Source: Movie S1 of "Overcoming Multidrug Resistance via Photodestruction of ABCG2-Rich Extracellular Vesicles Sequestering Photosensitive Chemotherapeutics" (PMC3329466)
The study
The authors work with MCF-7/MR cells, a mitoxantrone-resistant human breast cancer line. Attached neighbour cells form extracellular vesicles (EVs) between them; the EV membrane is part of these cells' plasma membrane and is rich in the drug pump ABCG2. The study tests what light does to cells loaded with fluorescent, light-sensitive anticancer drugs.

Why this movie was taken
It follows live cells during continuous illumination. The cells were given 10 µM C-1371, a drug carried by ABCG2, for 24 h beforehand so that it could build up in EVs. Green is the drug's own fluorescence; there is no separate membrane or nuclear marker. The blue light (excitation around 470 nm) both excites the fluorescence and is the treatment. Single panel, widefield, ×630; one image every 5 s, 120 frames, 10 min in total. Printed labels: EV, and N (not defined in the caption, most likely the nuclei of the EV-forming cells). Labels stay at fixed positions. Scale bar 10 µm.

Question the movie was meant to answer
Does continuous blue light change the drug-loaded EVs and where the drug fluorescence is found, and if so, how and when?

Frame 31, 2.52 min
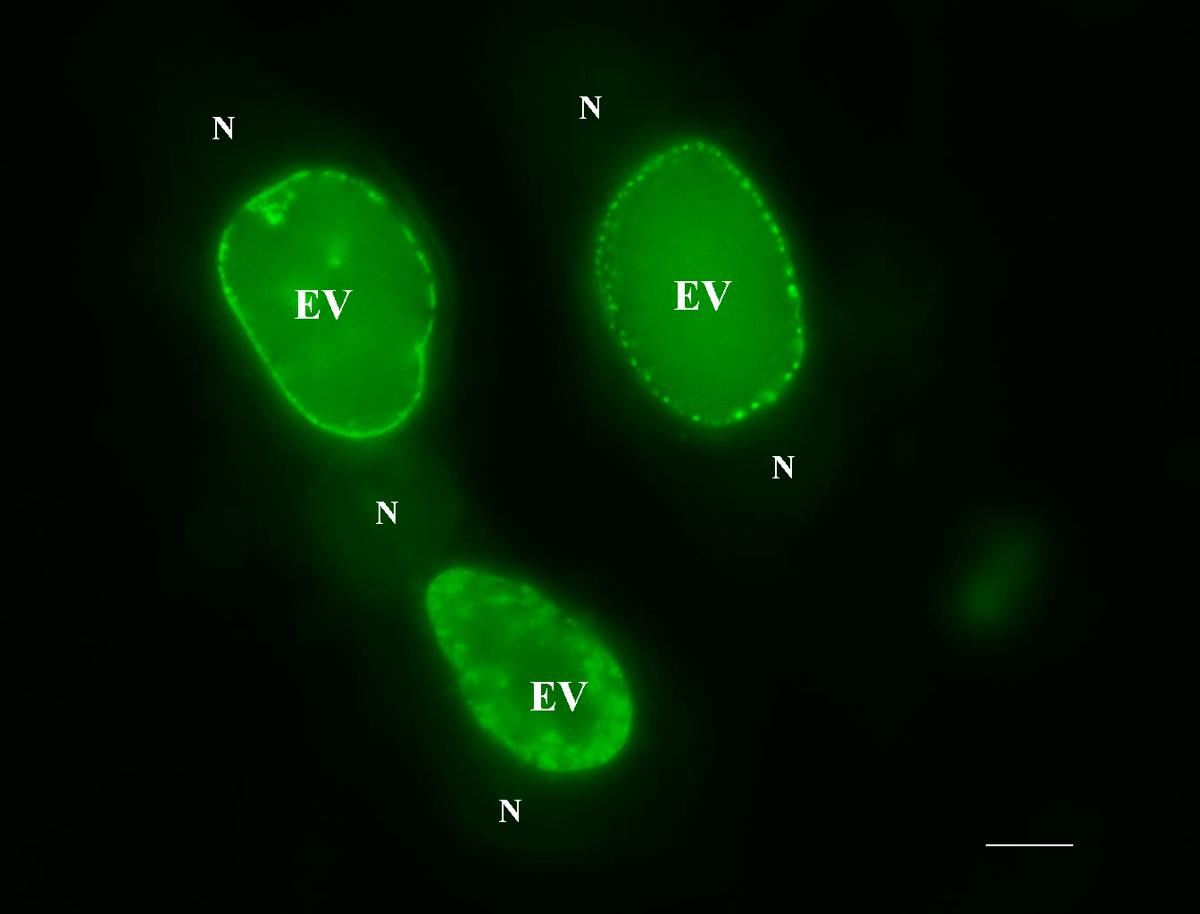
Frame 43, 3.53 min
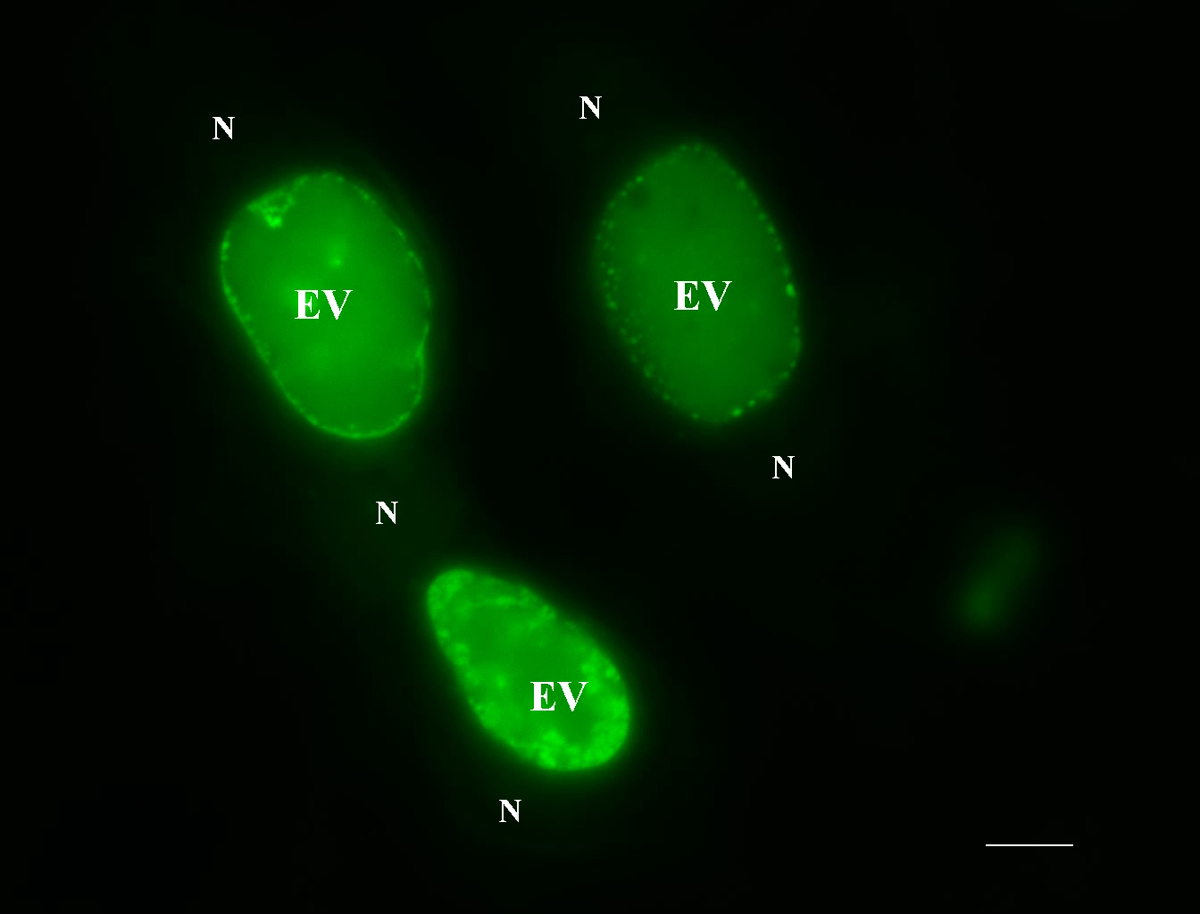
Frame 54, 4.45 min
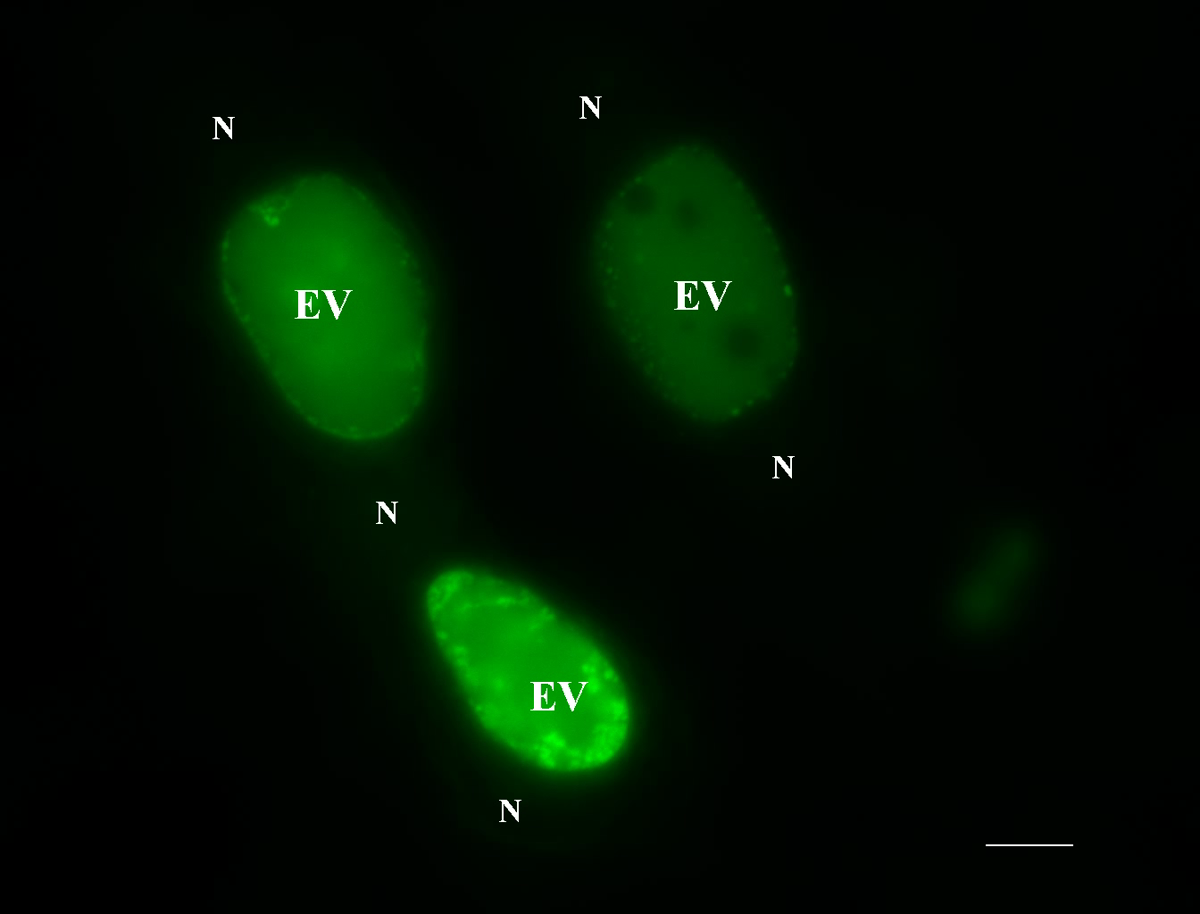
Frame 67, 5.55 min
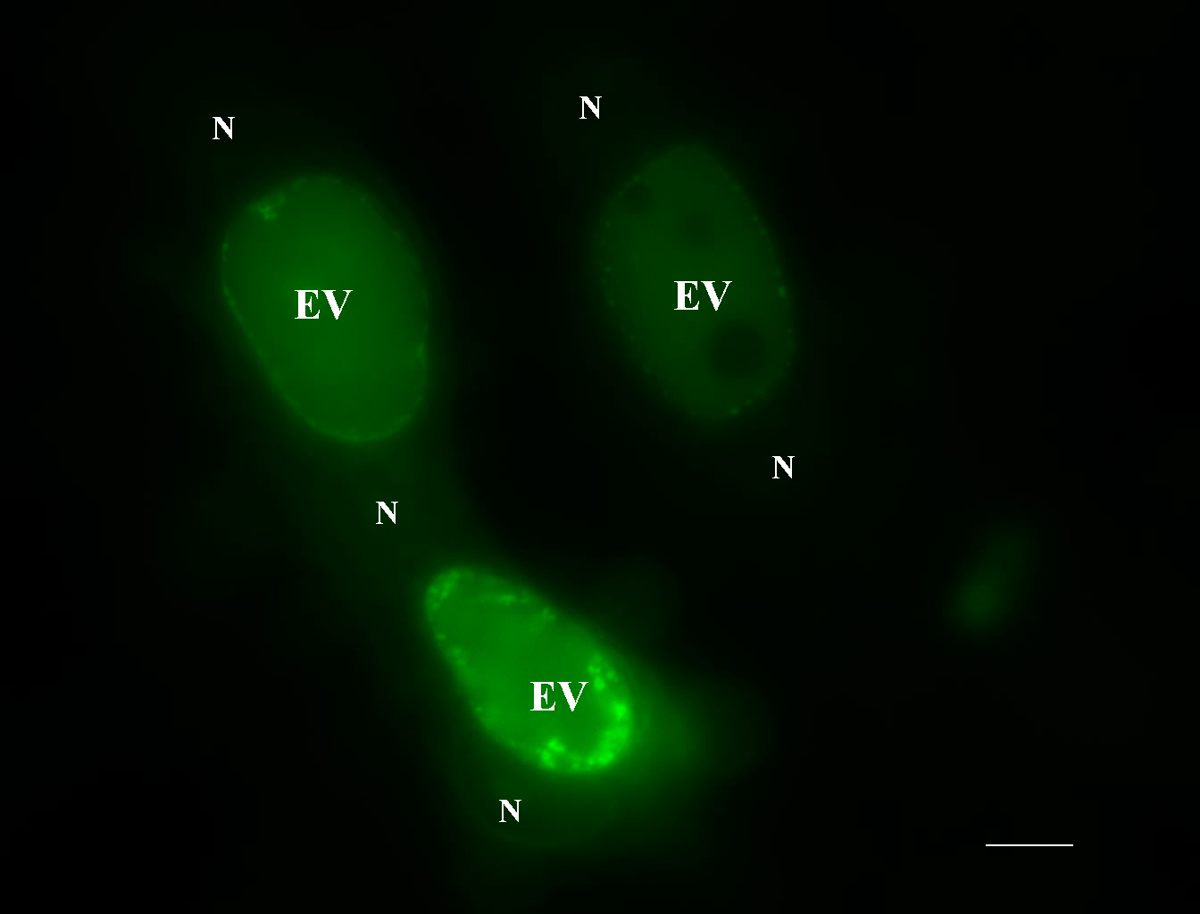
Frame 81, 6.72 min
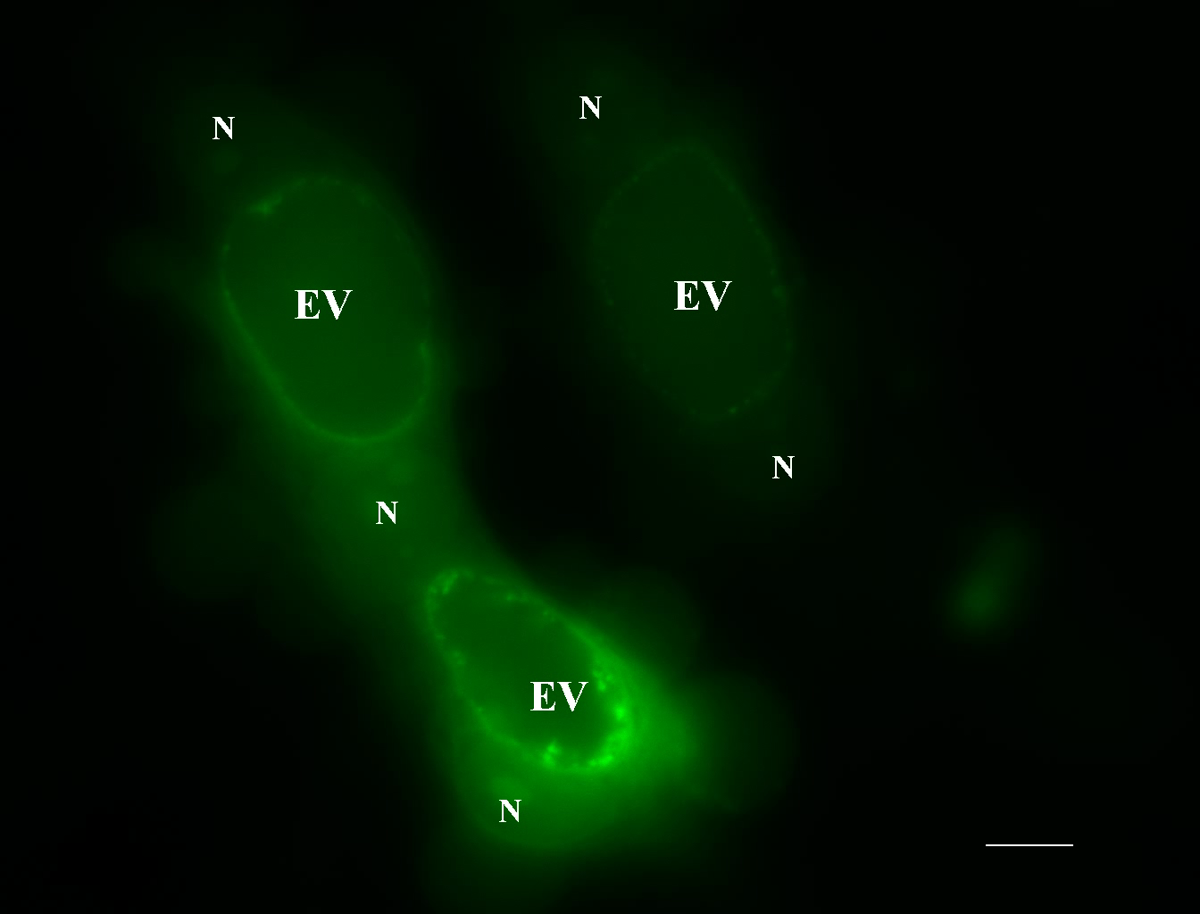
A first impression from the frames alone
Round dark bodies grow in a closed vesicle before its cells brighten. Frames: separate round dark spots appear at about 3.0, 3.5 and 3.8 min, stay in place and grow, the largest to about 6 µm. They lose contrast as the lumen dims after about 5.5 min. They begin more than a minute before the neighbouring cytoplasm turns upward at about 4.6-5.1 min. Inference: bordering cells may bleb into the lumen, so cortex damage would precede permeabilisation. Fluid vacuoles, or gas or lipid droplets that exclude drug, are alternatives. No similar spots are visible in the other two lumens.

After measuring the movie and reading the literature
Drug-poor bodies swell inside one lit vesicle
In one of the six drug-filled pockets between cancer cells that were looked at, three round drug-poor bodies appeared under light and swelled inside the pocket about one to two minutes before the cells around it visibly brightened, then faded from view.

The cause of this event could not be tested: there are no z-stacks, no membrane or cytosol marker, no leak tracer, and it is seen in only 1 of 6 vesicles (1 of 3 here; 0 of 3 by eye in Movies S2 and S4).

What is seen is solid. The vesicles are closed pockets shared by neighbouring cancer cells and filled with a fluorescent, light-activated drug. In the right-hand pocket of Movie S1, three round drug-poor bodies become measurable at about 2.9, 3.5 and 3.8 min and swell. The largest grows from 2.8 to 6.6 µm in about 1.5 min. At their peaks they are 19-39% dimmer than the surrounding lumen, against a spread of 2.3% at random lumen positions beforehand.

Timing holds in part. Cell regions are lowest at about 4.5-4.7 min and rising by 5.1. Two of the three bodies lead by more than a minute; the largest leads by about one or less. The lumen signal halves before any visible rise in the cells, and its glare could hide an early leak. That cell surfaces deform before they leak is therefore not shown.

What the bodies are is inferred. Cells in this movie do form outward round lobes, as in the paper's bright-field image, so blebs on the lumen-facing side are plausible. But the first lobes surround the lower vesicle, which shows no such bodies; lobes near the right vesicle appear only after its bodies have faded. From 6.13 to 6.81 min the largest body's interior rises from 30 to 40 grey levels, about as much as the cells, while the lumen stays near 41. This speaks against an inert droplet, but it could be filling, shrinkage or loss of focus. A second body fades roughly with the lumen and decides nothing. Later no body becomes as bright as the cytosol, so a lasting open connection is not supported. Blebs that seal, leak or collapse remain the best guess, at about even odds.

The paper partly has it. It reports drug-free 'multiple small intravesicular structures' in vesicles after light, with wall proteins on their membranes, and reads them as resealed fragments of a ruptured wall. The text and figures viewed do not describe growth, timing or fading. The bodies here are fewer and larger. Light-driven pores and division are known in synthetic vesicles. So this is a new case of a known kind: one vesicle's glimpse of how such bodies may form.

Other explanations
1. Fluid-filled vesicles from torn wall that reseals (the paper's MSIS mechanism), without cytosol: about 0.25. For: MSIS are reported dye-free. Against: bodies grow while the wall outline looks continuous at this resolution; published MSIS are many and by eye about 1 µm, versus three of 3-6.6 µm here.
2. Cell or intracellular vacuole bulges above or below focus displacing lumen dye: about 0.17. For: widefield; B begins blurred and sharpens; B keeps about 55-60% of lumen light. Not separable without z-stacks.
3. Gas, lipid or condensate droplets: about 0.06. Against: B fills or shrinks while the lumen is flat. A does not exclude it.
4. Bleaching, drift, compression or display artefact: about 0.02. Against: discs grow over tens of frames in one lumen only.

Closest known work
Nearest: PMC3329466 (source, opened in passages): same system, dye-free vesicles in the EV lumen after light (MSIS). Same: drug-poor bodies inside an illuminated lumen. Left as new: growth of three larger bodies in one vesicle, their start before the visible cell rise, and their fading.
PMC3025911 (opened, passages): structure of these EVs, with microvilli-like projections into the lumen; no light-induced bodies in the passages read.
PMC8323123 (opened, passages): light plus a photosensitiser oxidises membrane of synthetic vesicles, opens transient pores within minutes and, with osmosis, drives division; no cells.
PMC6096984 (search abstract only): light-triggered area increase and budding of giant vesicles by a photoswitch.
PMC9944300 (search abstract only): inverse blebs as giant vacuoles, driven by pressure.
PMC9930133, PMC8329733 (search abstracts only): apical extensions crossing bile canaliculi; not light damage.
PMC10288265 (search abstract only): membrane permeabilisation during photodynamic treatment; no lumen.
No paper on photodynamic blebs entering a closed lumen was found in 7 searches of titles and abstracts; the PDT literature is large, so this is a limited negative.

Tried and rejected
A dark-disc detector with free flood masks leaked outside the left and lower vesicles and is unusable there. With per-vesicle masks it worked: it recovered A and B (-0.147, -0.192). In the other two lumens minima reached -0.082 (left) and -0.135 (lower, at 1.8 min), mostly beside bright wall clumps or at mask edges, with no growing disc; small bodies could be missed in the clumpy lower lumen. S2 and S4 detector output is edge-dominated, so absence there rests on images only, and S4 lumens are small and partly under labels. Single-disc fits of B before 3.9 and after 6.6 min are not meaningful. 'Fade equals lumen dimming' was rejected for B, not for A. My earlier wording that outward lobes support blebbing of the same cells was too strong: the earliest lobes belong to the other cell group.

